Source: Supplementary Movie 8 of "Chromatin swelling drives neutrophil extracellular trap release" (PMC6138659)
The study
Neutrophils can release their own DNA as extracellular traps (NETs), a process called NETosis. The authors isolate neutrophils from the blood of healthy human donors, stimulate them in culture, and use live fluorescence imaging and atomic force microscopy to study the physical side of the process.

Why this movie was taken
It adds the third dimension to the paper's flat confocal movies, so that the cells can be followed at different heights above the surface they sit on. The cells are stimulated with 100 nM PMA, a chemical trigger of NETosis. Blue is chromatin (Hoechst 33342); red is membrane (PKH26). It is a single panel of live confocal stacks, with 1 µm between slices and one stack every 10 min. Scale bar 15 µm. No clock or height is printed. The file has 432 frames, too many for one per 10 min, so it probably steps through the slices of each stack before moving to the next time; this is not stated. A change between neighbouring frames may therefore be a change of focus.

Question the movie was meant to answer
How do the cell membrane, the chromatin and the overall shape of the cells change after stimulation, near the surface and higher up?

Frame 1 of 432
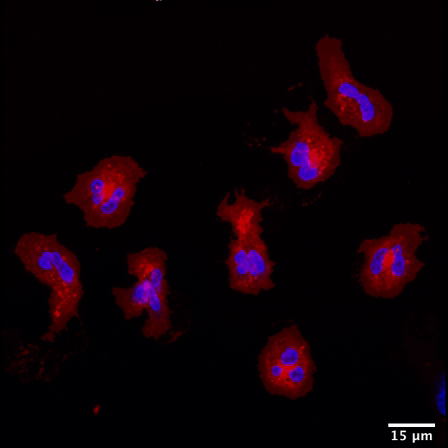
These are human neutrophils, short-lived white cells that crawl, engulf microbes and, under strong stimulation, expel their chromatin as a trap. Their DNA is normally packed as dense heterochromatin in a few lobes joined by thin bridges, which helps the nucleus squeeze through tissue. PMA bypasses surface receptors and activates protein kinase C; in other work this drives an NADPH oxidase burst, after which granule proteases and histone modification loosen the chromatin. The experiment asks how nucleus, membrane and cell shape change together, at the surface and above it.

At this point the cells are intact and the chromatin is still packaged: Hoechst marks separate, sharp-edged lobes, two or three in most cells, with none spread through the cytoplasm. The cells are adherent and well spread, about 20 to 34 µm long. Outline, lobes and inner membrane all look sharp together, so this is probably a projection of several heights rather than one slice, and the frame alone cannot say what lies above what. Several cells are elongated, with broad lamella-like margins and narrow, ragged ends, and PKH26-labelled scraps lie beside some of them, probably membrane left on the substrate as they moved or retracted. PKH26 is also concentrated in puncta and in patches over, between or beside the lobes, probably dye internalised into endosomes and other inner membranes. The frame cannot show how long PMA has been acting, but NETosis has not visibly advanced.

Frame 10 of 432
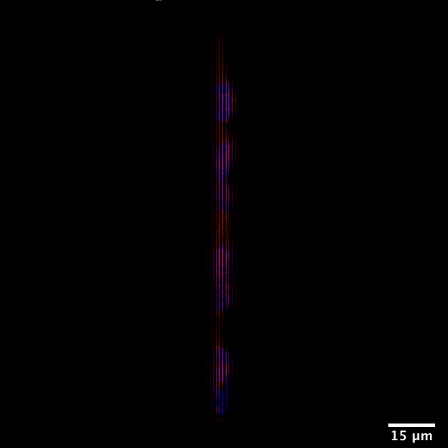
The neutrophils have not visibly changed. The movie turns a 3D reconstruction rather than stepping through focus, so their apparent narrowing is a change of viewing angle.

Now seen edge-on, the cells form one thin adherent layer. Their PKH26-labelled extensions are only about 2 to 3 µm deep, while the Hoechst-labelled lobes occupy thicker mounds about 4 to 5 µm tall. Axial blur probably inflates these heights, and the stripes are the 1 µm slices. Such flattening fits strong adhesion with actin-driven spreading, known for activated neutrophils, with the nucleus as the bulkiest content. The lobes stayed separate until foreshortening overlapped them, so mixing of chromatin and membrane signals here does not indicate nuclear rupture. At about 10° per frame, a full turn takes 36 frames; twelve turns would fill the file, perhaps one per time point.

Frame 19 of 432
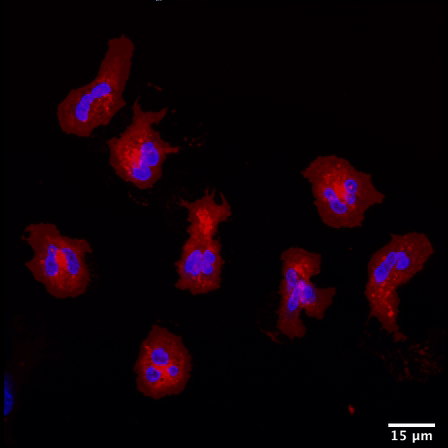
The neutrophils did not visibly change; the reconstruction has turned from edge-on to face-on and now shows the same stack from behind. It is essentially a mirror image of the first view, because each projection combines all heights, so it does not reveal a separate lower surface. The Hoechst-labelled lobes separate again as the view opens, supporting the idea that their overlap edge-on was only projection. Chromatin therefore still looks confined in lobes.

The membrane distribution suggests cell polarity. In the curved cell near the scattered PKH26 scraps, the nucleus sits in the broad end while bright puncta fill the narrow end facing the scraps. That end is probably a retracting tail that shed membrane while its adhesions held. In several other cells PKH26 gathers between the lobes, or above or below that gap, which fits dye-carrying endosomes clustering near the centrosome, though no centrosome is labelled.

The chromatin at the field border, about 13 µm long and unlobed in its visible part, belongs to a spread cell cut off by the border. Its PKH26 is much fainter than its neighbours', but still outlines a flat body with ragged extensions beside the nucleus. Weak dye loading explains the poor outline, so there is no sign of decondensation or damage.

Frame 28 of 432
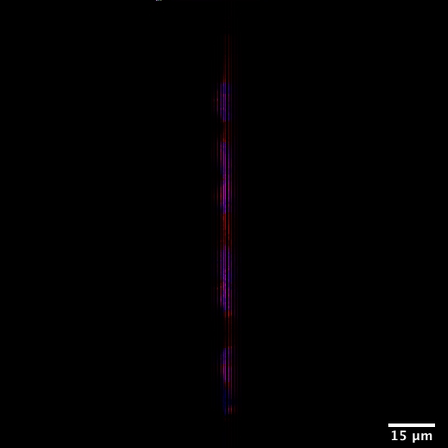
The neutrophils have not visibly changed: the same stack has turned edge-on again, now seen from the opposite edge. They remain spread and firmly attached, with the flat side presumably on the substrate, where the small PKH26 scrap also lies, and the nuclei pushing the free surface up into mounds about 4 to 5 µm high.

At several mounds, faint PKH26 extends slightly beyond the Hoechst signal on the free side. This fits a plasma membrane still draped over the lobes and gives no sign of chromatin spilling upward, although 1 µm slices and axial blur cannot prove the membrane is intact.

The nucleus at the field border also forms a thin layer. That fits a well-spread cell whose PKH26 is weak, so its flatness is no sign of release.

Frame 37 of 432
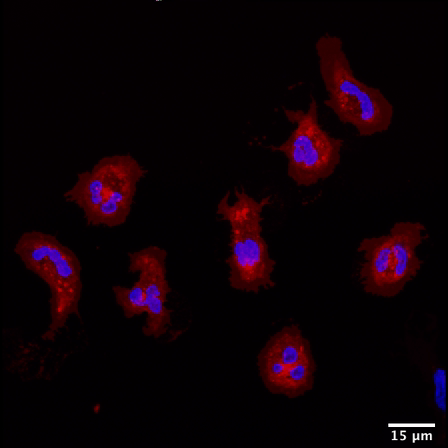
The neutrophils are moving and reshaping their nuclei inside cell bodies that stay spread and attached. The abrupt rearrangement once the view returns face-on is too large for the small remaining turn, so this is probably the next stack, about 10 min later, which supports one full turn per time point. In the central cell, the nucleus sits about 3 µm farther from the broad end, with bright PKH26 behind it. The lobes of the small branched cell and of the cell below the uppermost have clustered, while the curved cell's band-like nucleus is slightly longer, about 16 instead of 14 µm. The uppermost nucleus, already a band, keeps its length.

Cytoskeletal forces on a soft, lamin A-poor nucleus probably drive this, so the cells appear alive and active, without chromatin spreading into the cytoplasm. Small PKH26-poor spots in the upper-left cell beside its lobes may be vacuoles or granule-filled cytoplasm. More of the unlobed nucleus at the field border has come into view, bright and sharp-edged within its weakly labelled cell, so it too looks compact.

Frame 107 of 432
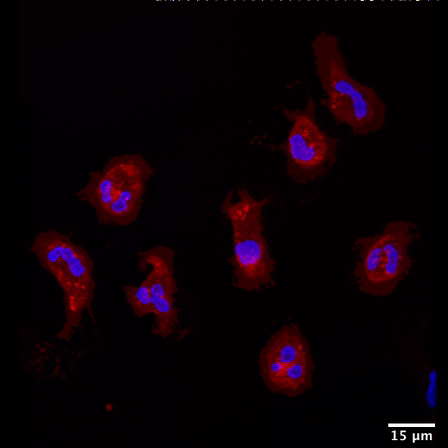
The neutrophils appear to be starting to round up above an outline that stays anchored. Only one new stack, roughly 10 min, seems to have passed. In the cell below the uppermost one, the dome over the nucleus has risen from about 5 µm in the first stack to about 7 and now 8 µm. Brighter PKH26 outlines it, and more weakly the upper-left and right-hand cell bodies, leaving a dim, flat skirt outside. Cytoskeletal reorganisation or swelling is probably gathering cytoplasm toward the centre while adhesions hold the edges. The ragged ends barely shift, so crawling has largely stalled, although the branched cell's arm has bent into a deeper hook.

The nuclei are gathering their lobes, not yet decondensing. At this tilt the central nucleus looks round and the one below the uppermost cell kidney-shaped, but face-on in the same stack the first shows a clear cleft and the second overlapping lobes. Seen from above, most nuclei now cover about 50 µm² instead of about 60, the opposite of swelling. Three separate lobes persist in the lowest cell, and no chromatin has visibly spread through the cytoplasm. Bright PKH26 puncta, probably endosomes, remain in the central cell's narrow end.

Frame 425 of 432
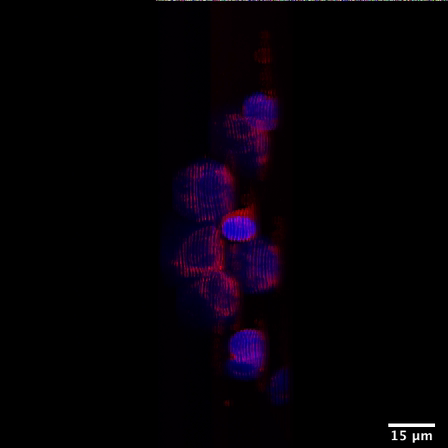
The neutrophils have passed through most of NETosis in the roughly nine stacks, about 90 min, since the last note. Retraction usually came first: by about 40 min after the first stack several cell bodies had risen to about 8 to 11 µm, and PKH26 rings and specks began to mark ground they had covered, while chromatin was still compact in all but one cell. In other work actin disassembles before the later steps of NETosis (PMC7502743), which could release the cell's grip, but actin is not labelled here.

Chromatin then loosened abruptly, starting between one stack and the next: in the cell below the uppermost at 30 to 40 min, the curved and branched cells at 40 to 50, the upper-left at 50 to 60, the uppermost and right-hand cells at 60 to 70, and the lowest at 70 to 80. Several nuclei first merged their lobes into one compact ball. Chromatin area grew roughly three- to sixfold, filling the cells. From about 70 min faint Hoechst spread past the PKH26 rim sideways and on the free side, suggesting rupture.

Nearly edge-on, the bodies now stand about 11 to at least 19 µm high, where the stack ends. The central cell alone keeps a bright, compact ellipsoid about 11 by 8 µm, with PKH26 gathered to one side. Hoechst nearly halved in the last stack, background included, so that drop does not show DNA loss.

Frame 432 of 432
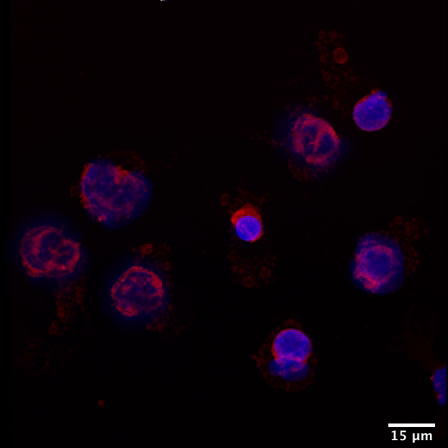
The neutrophils did not visibly change, because the same stack has only turned back to face-on. This view shows different cells at different stages of NETosis. In the curved, branched and right-hand cells and the one below the uppermost, dim Hoechst extends several micrometres past the PKH26 rim, and in the upper-left cell a sharp-edged, heart-shaped chromatin mass bulges beyond it. The central nucleus, though brighter, has no such halo, so blur alone is unlikely. Chromatin has probably escaped through a ruptured membrane, sideways as well as upward.

Other cells suggest more local openings. In the uppermost cell, filled by one round chromatin mass, a bud about 3 µm wide pokes through the rim beside some PKH26 specks. In the lowest cell, a dimmer chromatin mass adjoins a 12 µm sphere across a PKH26-rich waist, perhaps squeezing through a gap, though an overlapping lobe would look similar. The central cell keeps a compact nucleus about 8 to 9 µm wide beneath its membrane cap.

PKH26 rings and specks lie beside most cells, often where they once spread, probably vesiculated membrane left by retraction. Swelling chromatin may supply the outward pressure and weakened membrane the exit, but neither force is measured here.

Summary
Human neutrophils normally keep their chromatin packed in lobes inside a crawling, adherent body. PMA activates protein kinase C; other work links this to oxidant production, proteolysis and histone modification that loosen DNA until it swells and escapes. The movie gives one full turn per stack, twelve in all, so times count from the first stack, not from PMA.

At 0 min (frame 1) the cells were flat and their chromatin lobed. At 10 min (frame 37) nuclei were shifting and reshaping. By 20 min (frame 107) membrane domes outlined several cell centres above anchored skirts, while the nuclei stayed lobed and compact. At about 30 to 60 min the bodies retracted and rounded, leaving membrane behind. Chromatin loosened cell by cell, from 30 to 40 min in the first to 70 to 80 min in the last, growing about three- to sixfold in area. By 110 min (frame 432) at least five cells had Hoechst beyond the membrane rim, suggesting release, and only the central cell kept a compact nucleus. Its nucleus had moved about 11 µm overall toward the narrow end, mostly in the first 10 min and between 30 and 50 min. Cytoskeletal loss and membrane weakening probably contributed, but neither was labelled.

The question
The movie answers this largely. Near the surface, flat cells pull in and leave PKH26 rings and specks on ground they had covered. Higher up, bodies grow from about 4 to 5 µm tall (frames 10, 28) to 11 to at least 19 µm (frame 425), where the stack cuts off the tallest. Several cells rise to 8 to 11 µm by 40 min while their chromatin is still compact, so early rounding does not need chromatin swelling. Membrane first outlines a dome, then becomes rims, caps and internal strands. Chromatin goes from lobes to swollen masses, often through one compact ball. From about 70 min Hoechst lies beyond the rim sideways and on the free side, so release is not confined to the substrate. The 10 min steps miss the moment and site of rupture, blur limits heights, and without unstimulated cells the changes cannot be attributed to PMA alone.

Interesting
First, the central cell seems stalled at a step others pass. The right-hand and lowest nuclei were also compact balls, but for only one or two stacks before they swelled; the central one stayed so from about 40 to 110 min. It may be dying by an apoptosis-like route or have failed to decondense. The persistence is fairly certain, the cause is not. Longer imaging with caspase-3, citrullinated histone and membrane-impermeant DNA markers would test this.

Second, PKH26 forms strands across the chromatin in the curved cell and the one below the uppermost, present as soon as their chromatin loosens, at 40 to 50 min, and still there at frame 432. Internal membranes may be trapped or folded around swollen DNA, though overlying surface folds would look similar. I am moderately sure of the pattern; single slices, nuclear-envelope and ER markers, or electron microscopy would distinguish these.

Third, rings up to about 5 µm wide mark areas where cells once spread. The largest, in the uppermost cell's former tail, is an elongated dense patch at 40 min and a ring by 50 min. Adhesions may have held membrane that then sealed into vesicles. I am confident of the location and order, less of the mechanism; integrin labelling with TIRF imaging, or weaker adhesion, could test it.

